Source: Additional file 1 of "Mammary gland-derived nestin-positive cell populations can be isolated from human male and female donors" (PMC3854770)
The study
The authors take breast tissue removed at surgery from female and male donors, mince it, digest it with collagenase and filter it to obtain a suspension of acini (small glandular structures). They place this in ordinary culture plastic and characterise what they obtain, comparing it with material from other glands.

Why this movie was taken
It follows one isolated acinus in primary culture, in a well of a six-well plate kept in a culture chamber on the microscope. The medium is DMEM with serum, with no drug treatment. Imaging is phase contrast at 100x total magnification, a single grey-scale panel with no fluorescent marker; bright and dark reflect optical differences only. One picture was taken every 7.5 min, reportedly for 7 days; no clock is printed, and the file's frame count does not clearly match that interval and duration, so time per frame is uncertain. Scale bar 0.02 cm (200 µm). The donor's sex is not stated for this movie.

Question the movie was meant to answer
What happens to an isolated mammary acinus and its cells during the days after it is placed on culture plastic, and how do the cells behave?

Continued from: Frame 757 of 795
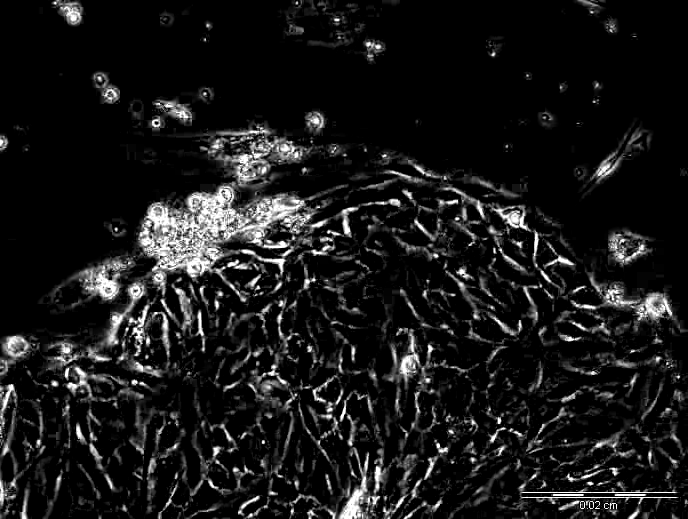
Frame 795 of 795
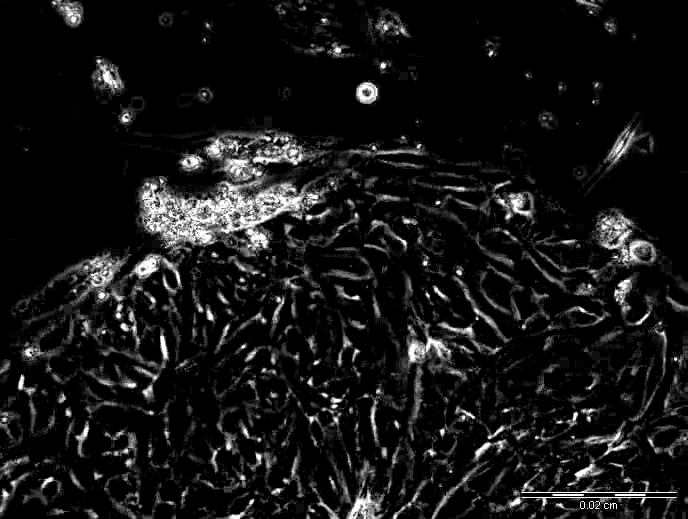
The sheet is still expanding by closing its concavities. On the lagging flank, the notch below the crust filled behind a taut edge, slowly at first and then quickly late on, and the flattened cell outside now adjoins the sheet. The large crust mass lengthened along the margin above a straight, smooth border, while sheet cells advanced about 30-40 µm beneath it. It therefore still seems gripped yet carried outward.

The apex flattened into an arc of narrow cells and now abuts the fibre-like stromal group. On the leading side, a taut edge appeared and dispersed as the sheet reached a separate granular group. The core's tip receded by roughly 25 µm, so it may still be feeding cells outward.

Overall, the acinus unfolded into a cohesive, epithelial-looking sheet, through adhesion, flattening and collective migration. Division may have added cells, but none was confirmed and flattening of a thick core could supply much of the area; phase contrast cannot establish cell identity.

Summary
The acinus attaches to plastic and unfolds. Cells leave its thick core, flatten and advance as a sheet, probably through integrin adhesion, actin-driven protrusion and retained cell-cell junctions. Times and speeds below assume 7.5 min per frame; if the file instead spans 7 days, times are about 1.7 times longer and speeds lower by the same factor.

At the start, a compact acinus with flattened cells at its rim already gripped the plastic. Its footprint doubled by frame 57 (about 7 h). By frame 189 (about 24 h), spread cells surrounded a shrinking core, with rounded cells crusting the rim. By frame 347 (about 43 h), a rounded, mostly polygonal mosaic had formed. The margin advanced unevenly: corners led, strands failed, and concavities filled behind taut edges. The sheet's interior also drifted outward from the core, at roughly 2 µm/h through frames 221–589, with little net rotation. By frame 589 (about 74 h), the core had become a few straight strands. The view then shifted to the upper margin, where the sheet kept advancing until frame 795 (about 99 h). Its final footprint was roughly ten times the original or more, though never wholly in view.

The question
The movie answers the question partly. It clearly shows that this acinus neither stays intact nor breaks into single cells: it attaches, spreads and becomes a cohesive, advancing sheet (frames 1, 57, 189, 347 and 589), still expanding at frame 795. Its cells change shape, align and repack, while separate spindle-shaped cells, probably stromal, move outside.

The movie does not establish cell identity, stem-like properties or division. A detached body resolving into two cells (frames 409–481) and a partition appearing in a rounded profile (frames 603–607) are possible divisions, but a detached pair or overlapping cells would look the same. Flattening of a thick core could supply much of the area, and its thickness is unknown. Only one acinus was followed, the donor's sex is unstated, and the view changes at frame 591.

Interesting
1. The core becomes straight, concave-edged strands that change abruptly (frames 521–589). Contractile cells, perhaps myoepithelial, may bear tension across the sheet. Confidence is moderate for tension and low for identity. Laser-cutting strands and measuring recoil, with and without blebbistatin, then staining for smooth-muscle actin and keratin 14, would test this.

2. Leading corners are temporary, while notches fill behind smooth edges (frames 257–325 and 757–795). Adhesion turnover may shift traction between anchors while an actomyosin cable draws concavities closed; in cultured MDCK epithelium, recessed edges carry the strongest cable and move fastest (PMC4510701). I am confident of the pattern, but not the mechanism here. Live actin and paxillin reporters with traction-force microscopy would test it.

3. Rounded cells persist as a crust that is carried outward, partly gripped by the sheet (frames 347–795). Some piles jump over 100 µm in a sampled step, so they are loose, yet one detached rounded cell returned to the margin and was enclosed by the advancing edge (frames 477–521). They could be dying, extruded, or viable but poorly adherent cells. I am confident of the carrying, but not their fate. Viability dyes, caspase and EdU labelling, and replating the collected crust would distinguish these.

